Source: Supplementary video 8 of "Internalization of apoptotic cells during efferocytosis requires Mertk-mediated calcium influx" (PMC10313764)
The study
The authors use mouse macrophages fed apoptotic cells, or beads coated with phosphatidylserine (PS) as stand-ins for them, and ask what intracellular calcium does during uptake. One candidate they test is myosin light chain kinase (MLCK), which phosphorylates myosin light chain and is activated by calcium-bound Calmodulin.

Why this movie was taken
It compares live bead uptake in two lines of the mouse macrophage cell line J774A.1. Left panel (Ctrl): control cells. Right panel (MLCK KO): cells depleted of MLCK by CRISPR/Cas9. CellMask (green) stains the plasma membrane; Cy3 (magenta) labels the PS beads, 6-8 µm across. Asterisks are placed by the authors on beads being engulfed. Time-lapse confocal microscopy, one image every 20 s for 30 min; no clock is printed. Scale bar 20 µm. The caption text stays below the panels.

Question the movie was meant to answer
How do cells with and without MLCK take in PS beads, and how long does internalization of a bead take in each?

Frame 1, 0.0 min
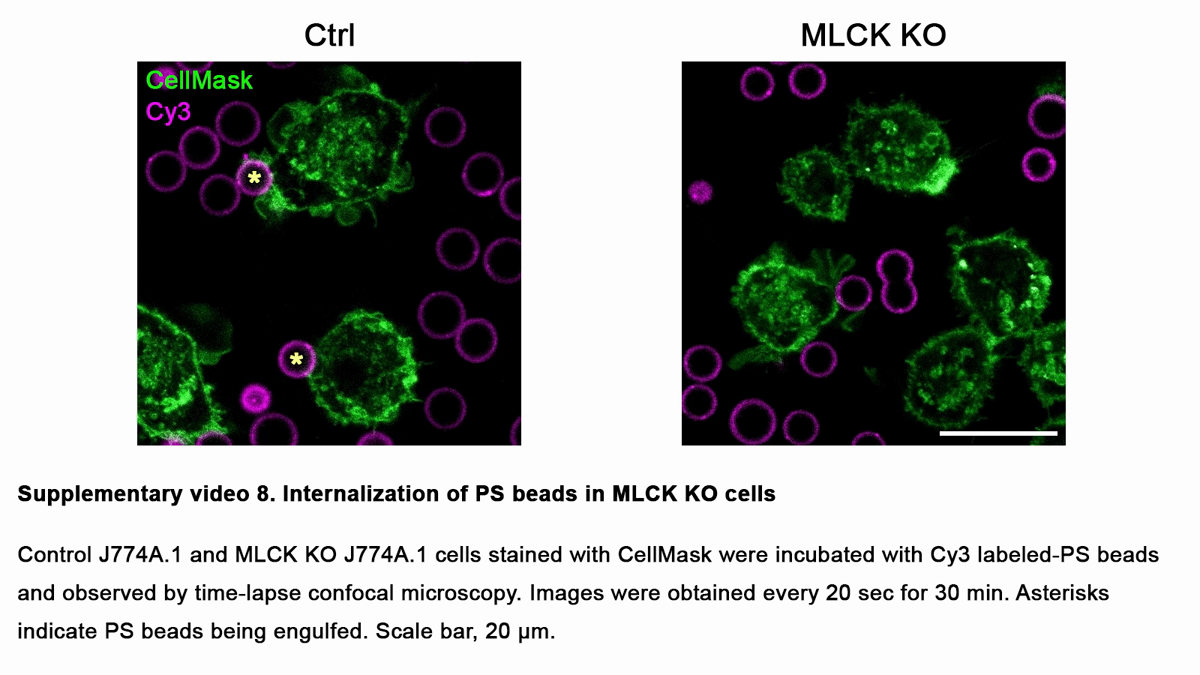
These J774A.1 macrophages are at the start of efferocytosis, the clearance of dying cells, with PS beads standing in for the corpses. From other work, receptors and bridging molecules on a phagocyte bind exposed PS, Rac-driven actin pushes membrane around the target as a cup, and the cup closes and draws the target inward as a phagosome. Calcium-bound Calmodulin can activate MLCK, whose phosphorylation of myosin light chain lets myosin II contract actin. That force could help shape, close or pull in the cup, so removing MLCK tests whether uptake needs it, and at which step.

Both lines look healthy and active: CellMask outlines ruffled, spiky surfaces and also marks internal vesicles, probably membrane already taken up by endocytosis. In the control panel, the upper cell has begun engulfing, since membrane signal overlaps the rim of its marked bead, whereas the lower cell only touches its marked bead at one side. Among the knockout cells, one with broad, finger-like ruffles abuts a bead, so losing MLCK has not abolished protrusion or contact. No knockout bead is marked yet, and none is clearly inside a cell in this optical section. Contact times before filming are unknown, so these beads may not share a starting point.

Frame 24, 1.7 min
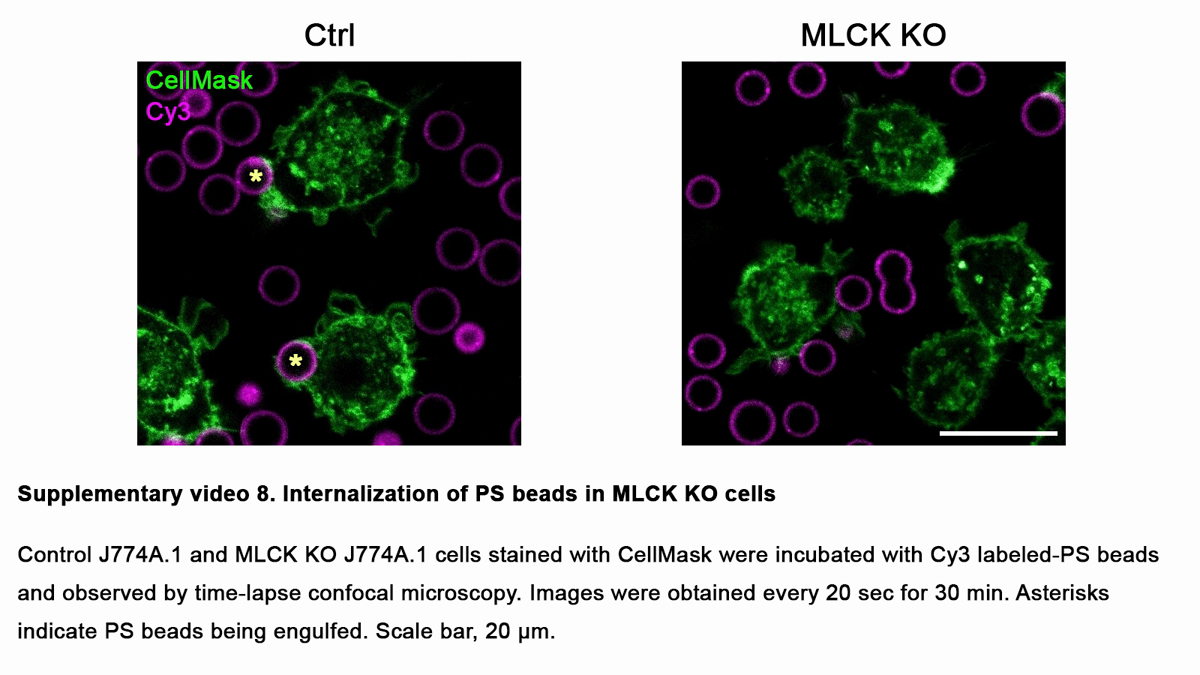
The lower control macrophage has wrapped its marked bead in under two minutes, going from one-sided contact to a membrane cup that surrounds it in this optical section. It first threw a thin, curved sheet around the far side of the bead, with a gap between sheet and bead, and then drew that membrane in until it lay close against the Cy3 rim. The early gap suggests a ruffle-like, actin-driven extension, probably joined to the cell above or below this plane, rather than membrane creeping forward strictly bead contact by contact. PS binding, contraction or both could have tightened it. The bead has hardly moved inward and still bulges from the cell, so wrapping precedes inward transport here; one plane cannot show whether the cup has sealed.

The upper control cell keeps membrane against its bead with little progress. The knockout cell still ruffles and touches its neighbouring bead but has built no clear cup, which is too little time to call a defect.

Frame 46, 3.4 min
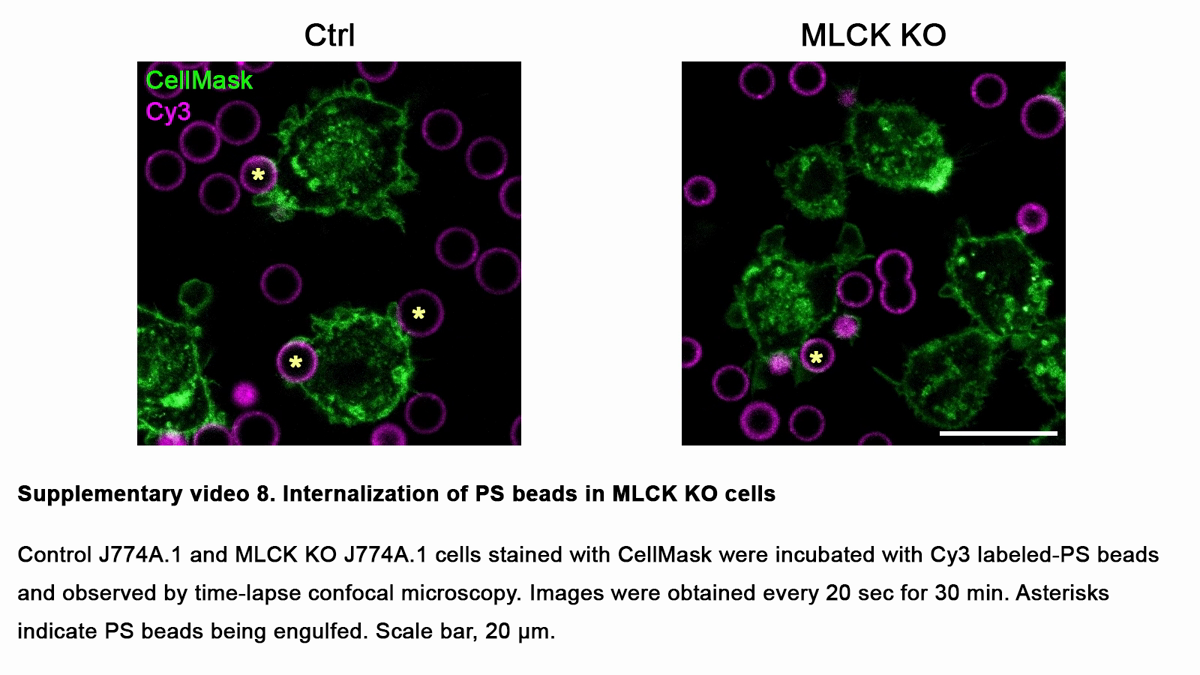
The lower control macrophage now captures a second bead while its first remains wrapped but not drawn inward. The new bead came about 2-3 µm closer to the cell within the first minute, then stayed at its edge, where a small membrane fold rises beside it. PS binding probably holds it there; a thin protrusion could have pulled it in, or it could have drifted into reach. The first bead still bulges out, so wrapping took under two minutes but the following step is slower, perhaps waiting for cup closure or contractile force. The upper control cell's bead has also barely advanced.

A neighbouring control cell curls a ruffle into an empty loop, so these macrophages fold membrane even without a bead in this plane.

The lower-left knockout cell now has a marked bead at its lower edge, and by 3.4 min it is spreading membrane over roughly half of that bead's rim, with a small sheet pushed out below it. Lacking MLCK thus permits bead capture and a prompt start to the cup, but these early minutes cannot show whether engulfment is slower.

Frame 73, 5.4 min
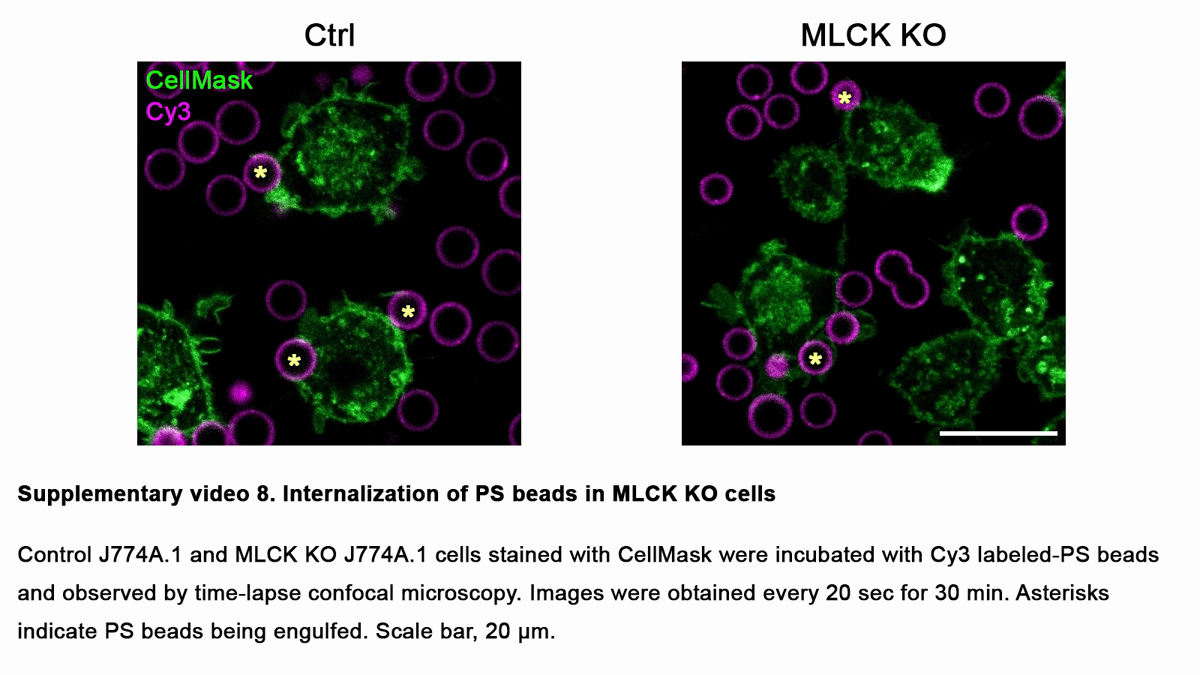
The lower control macrophage is now drawing its second bead against its margin: the bead advances about 2 µm in two minutes in small, steady steps and presses into the cell edge. Membrane projects over its upper side, so extension and inward pulling probably overlap here. The first bead, wrapped earlier, has hardly moved, as has the upper cell's bead. Wrapping and inward movement are thus not locked into one sequence, even within one cell. The steady advance would fit actomyosin traction, but this movie does not show myosin.

The lower-left knockout cell builds a cup just as fast. Within about two minutes of marking, its membrane surrounds the marked bead almost completely in this section, with small flaps hanging below, while the bead stays put. The same cell extends a curved membrane loop beyond the unmarked bead next to it. MLCK is therefore not essential for starting protrusion or for a first wrapping, as far as one plane can show. The upper knockout cell now has a marked bead at its edge; that bead's change from fuzzy disc toward ring reflects movement through the focal plane, not uptake.

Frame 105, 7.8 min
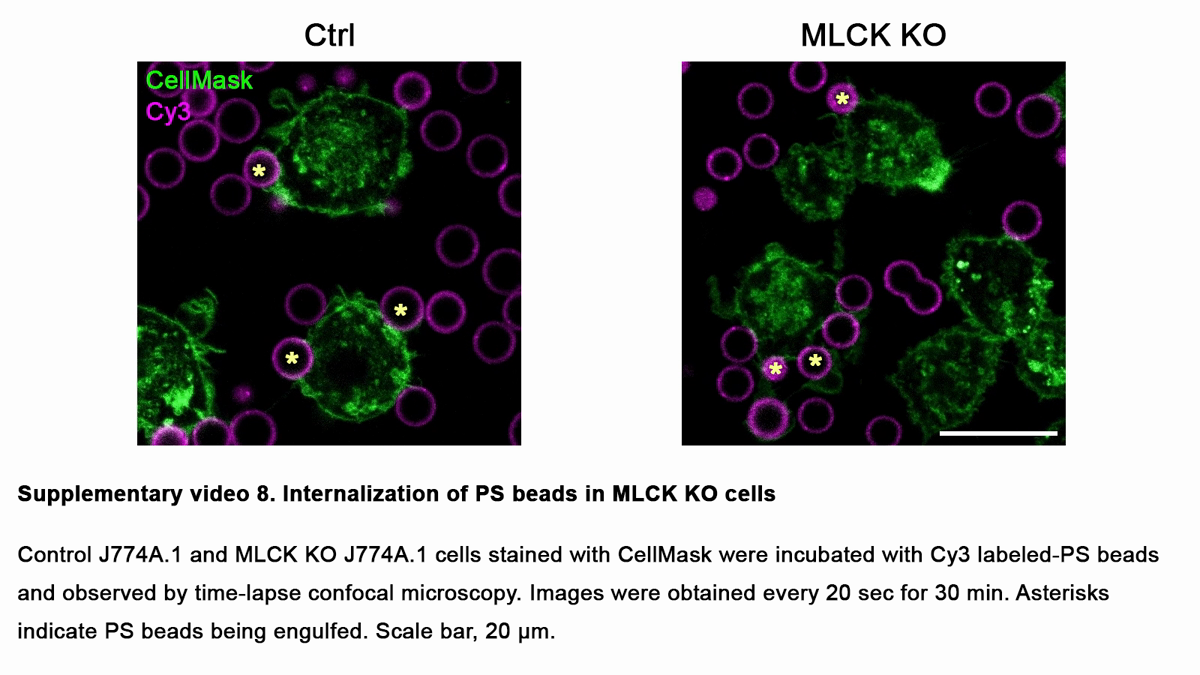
The lower control macrophage is stalling on its second bead: the bead advances about 1 µm more, mostly in the first minute, and the membrane fold over its upper side disappears from this section. The cell withdraws a broad ruffle and becomes rounder, so part of the movement may have followed the retreating cell edge. Its first bead stays wrapped and bulging. Another bead moves about 3 µm toward the withdrawn ruffle's side after 6.2 min; a retracting protrusion might have towed it, but drift is possible.

The upper control cell tightens a large empty membrane loop into a small one, perhaps as in macropinocytosis. Its marked bead stays put while membrane begins to hook over the bead's outer upper side.

The lower-left knockout cell is losing its grip on the cup it had built. From about 6 min the membrane around its first marked bead loosens and balloons outward as a broad sheet, and by 7.8 min only about a third of the rim still carries membrane. The cell also has a second marked bead at its edge, and neither bead sinks in. Both lines stall, but here the knockout cup itself reopens; whether that comes from missing contraction cannot be seen.

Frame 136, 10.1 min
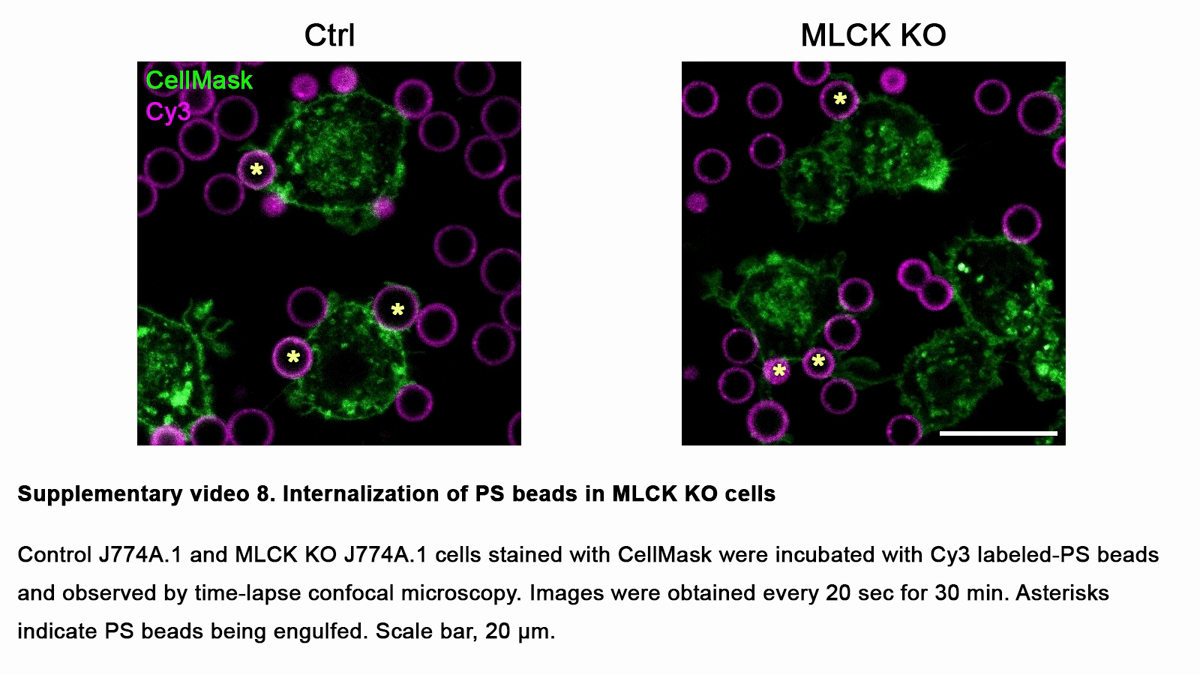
The lower control macrophage is renewing its attempt on its second bead: after the earlier fold was lost from this section, membrane rises again over the bead's upper side from about 9 min and now overlaps most of its outer rim. Cup building here looks repeated rather than one continuous advance, although a fold moving through the optical plane could look similar. The bead moves inward by only about 1 µm. The upper control cell likewise carries membrane around nearly the whole rim of its first bead, which also stays at the edge, so wrapping runs ahead of the slow inward step.

The lower-left knockout cell keeps the sheet that came off its marked bead and pushes it outward, until it reaches the neighbouring cell by 10.1 min. Protrusion therefore remains vigorous without MLCK, but this sheet overshoots rather than enclosing the bead; poor coupling to the bead surface is possible, as is ordinary ruffling. Its two marked beads have not sunk in. A touching bead pair has meanwhile approached the right-hand knockout cell by about 2 µm, by tethering or drift. Uptake still cannot be timed in either line.

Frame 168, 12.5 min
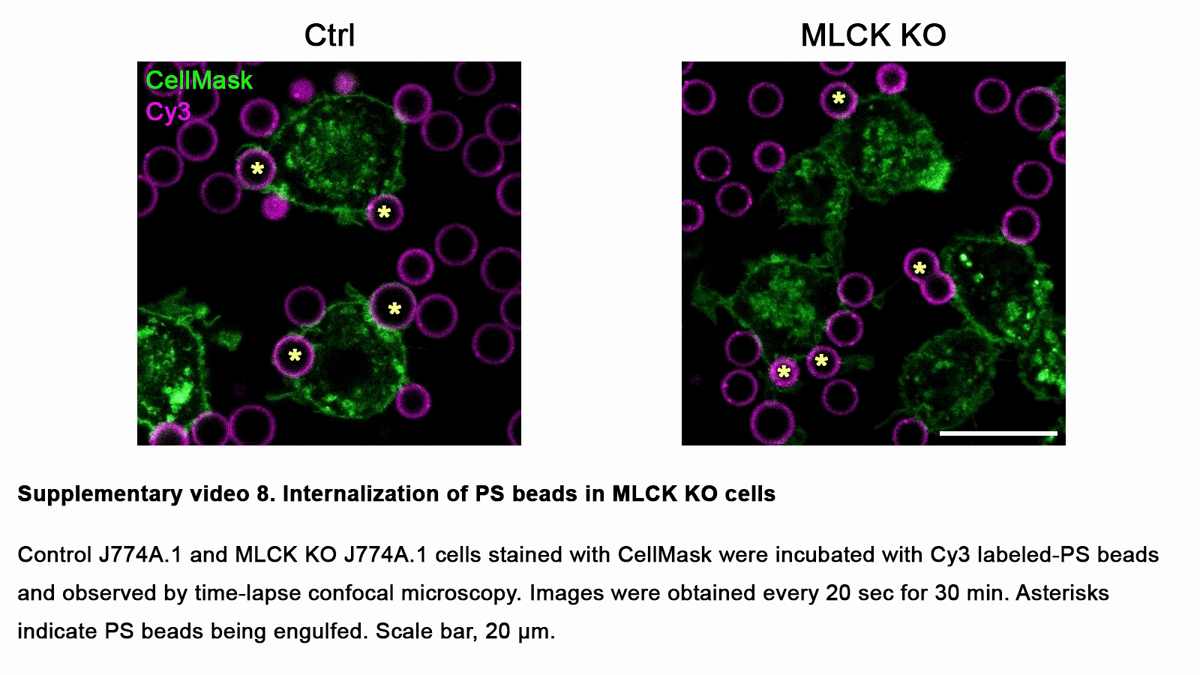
The upper control macrophage now has a second marked bead at its lower edge, held beside the site where it withdraws a large ruffle with empty loops. The ruffle shrinks by about 11.5 min without enclosing the bead, so protrusion and capture need not become a productive cup. The bead's change from disc to ring reflects a shift through the focal plane, possibly settling, rather than ingestion. The lower cell keeps membrane around both marked beads but moves them by no more than about half a micrometre, so its slow step continues.

The lower-left knockout cell draws its long sheet back from the neighbour after about 10.5 min to a short flap beside its first marked bead, and almost none of that bead's rim now carries membrane. The attempt begun early has thus been lost without uptake. The same cell sends a ragged process upward that touches the upper knockout cells from about 11.4 min. The right-hand cell's bead pair pivots, which swings the outer, now marked, bead about 2 µm toward the cell margin while the inner bead stays in contact. Thin, barely visible protrusions could hold it. Neither line has completed uptake by the authors' marks.

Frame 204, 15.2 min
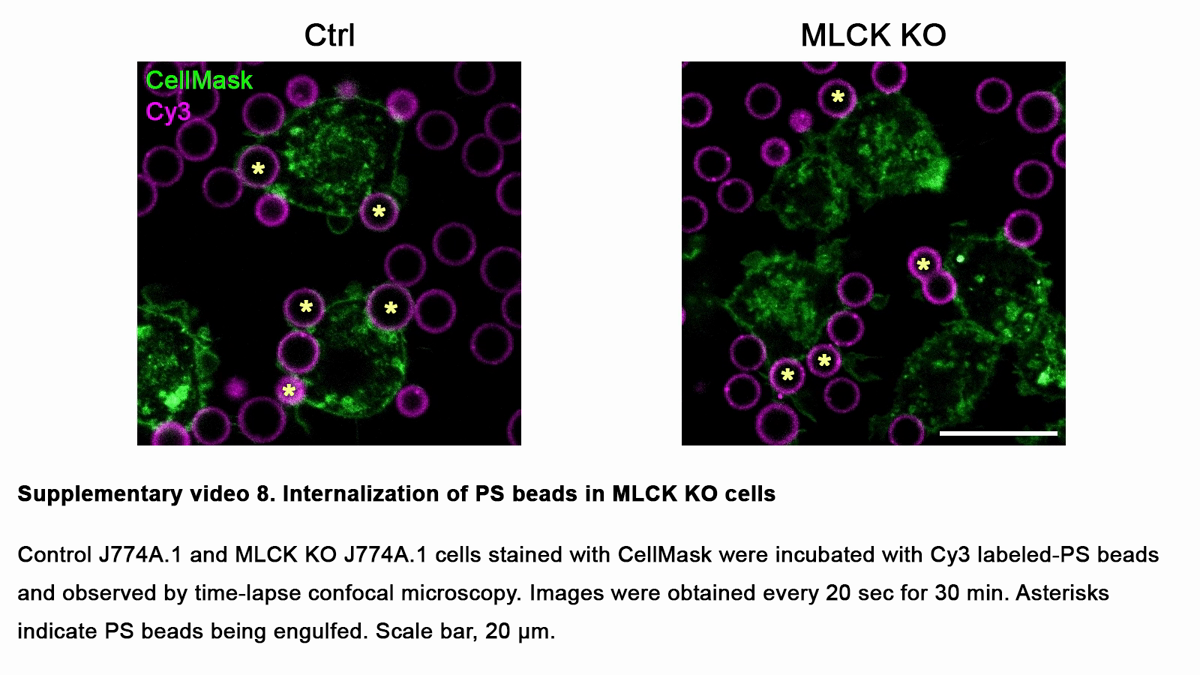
The lower control macrophage is handling several beads at once, and one may be finishing uptake. The long-wrapped bead nearest its dark central region loses its asterisk by 14.7 min, so the authors may count its engulfment as complete. It still sits at the cell margin and has moved less than 1 µm, so this section does not show sealing or inward transport. The same cell's contact with a stationary bead above is newly marked at about 14.1 min, and membrane soon covers more than half of that bead's rim. A third bead brightens where a ruffle had folded, and is marked by 15.2 min; a nearby bead free of the cell also comes into view, so settling or focal shift may explain its arrival.

The upper control cell's lower bead advances just under 1 µm, with membrane overlapping its rim and ruffles on both sides, which would fit a cup gaining traction.

The lower-left knockout cell withdraws the long process it had raised toward the upper cells by about 13.8 min. The knockout cells' marked beads shift by less than 1 µm and keep their asterisks. The longest-marked has waited only about 12.5 min, so no delay can be claimed yet.

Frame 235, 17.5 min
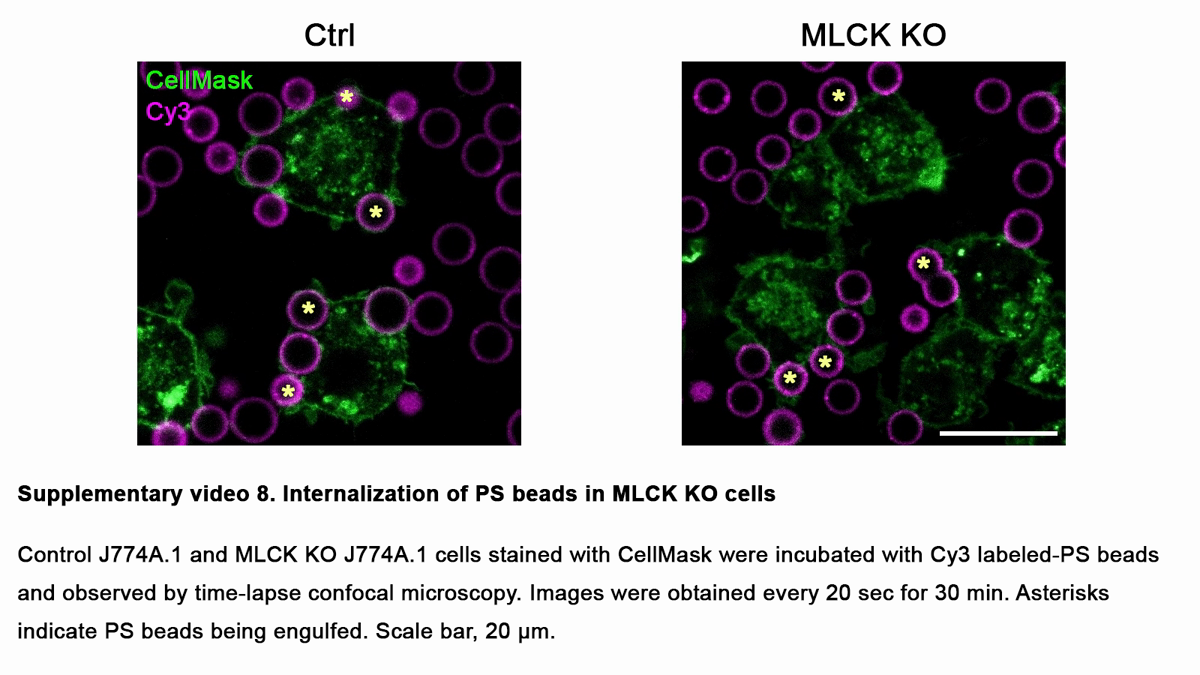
The control macrophages appear to finish two more uptakes. The upper cell's first bead loses its asterisk by 15.6 min, and the lower cell's second bead by 17.5 min. Each shifts inward by less than 1 µm. CellMask follows the outer side of the upper cell's bead and nearly all of the lower cell's bead rim, so this endpoint probably reflects wrapping or cup closure more than transport to the cell centre, though sealing is not resolved. By the authors' marks, engulfment took at least 15 min for the first and roughly 14 min for the second.

The upper control cell also takes on a bead at its top, which advances about 1 µm and is marked from about 16.5 min. Its lower bead edges inward among small ruffles.

The knockout cells keep all four marked beads at their edges with little net inward movement, while the lower-left cell's thin membrane again reaches its upper neighbours. That cell is spreading membrane back onto its two marked beads, and the right-hand cell lays membrane directly onto the upper side of its marked bead. The longest-marked knockout bead has been held for about 15 min, still within the range of the control beads, so a delay without MLCK is not yet shown.

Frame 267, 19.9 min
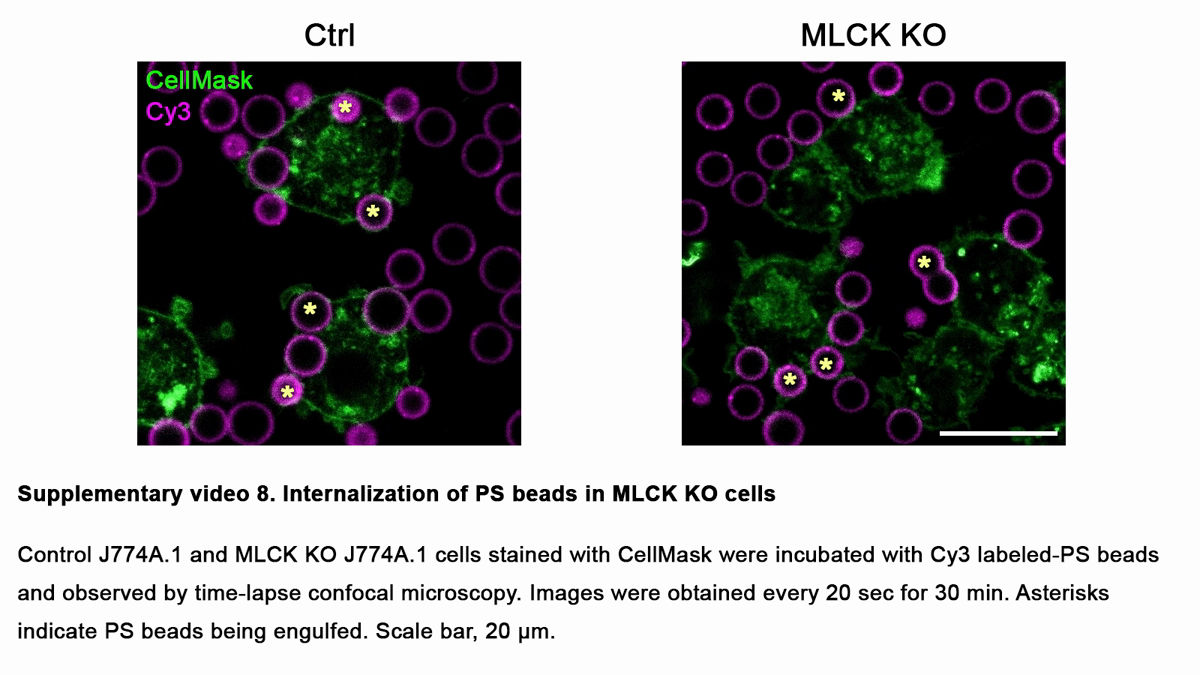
The upper control macrophage is drawing its top bead inward: the bead moves nearly 2 µm in small, steady steps while its neighbours stay put, and by 19.9 min it sits within the cell outline, with membrane over its outer side. This is the clearest movement into the cell outline so far and, only about 3 min after marking, shows that traction can come early. Actomyosin could power it, though membrane closing over the bead may also push it in.

The lower control cell's first bead, which lost its asterisk by 14.7 min, now shifts about 1 µm inward, as does the upper cell's first bead, supporting the idea that the authors' endpoint precedes deeper transport. Above the lower cell's first bead, a thin curved sheet rises past the outer side of a marked bead, probably a new cup attempt. A long empty ruffle below the cell forms and collapses.

The knockout cells' four marked beads stay in place, but the lower-left cell now re-covers its two: membrane overlaps well over half of each rim and passes along the outer side of the first. That bead has waited about 17 min, beyond the control durations timed so far, so a delay without MLCK gains modest support; late rewrapping fits it better than failed protrusion.

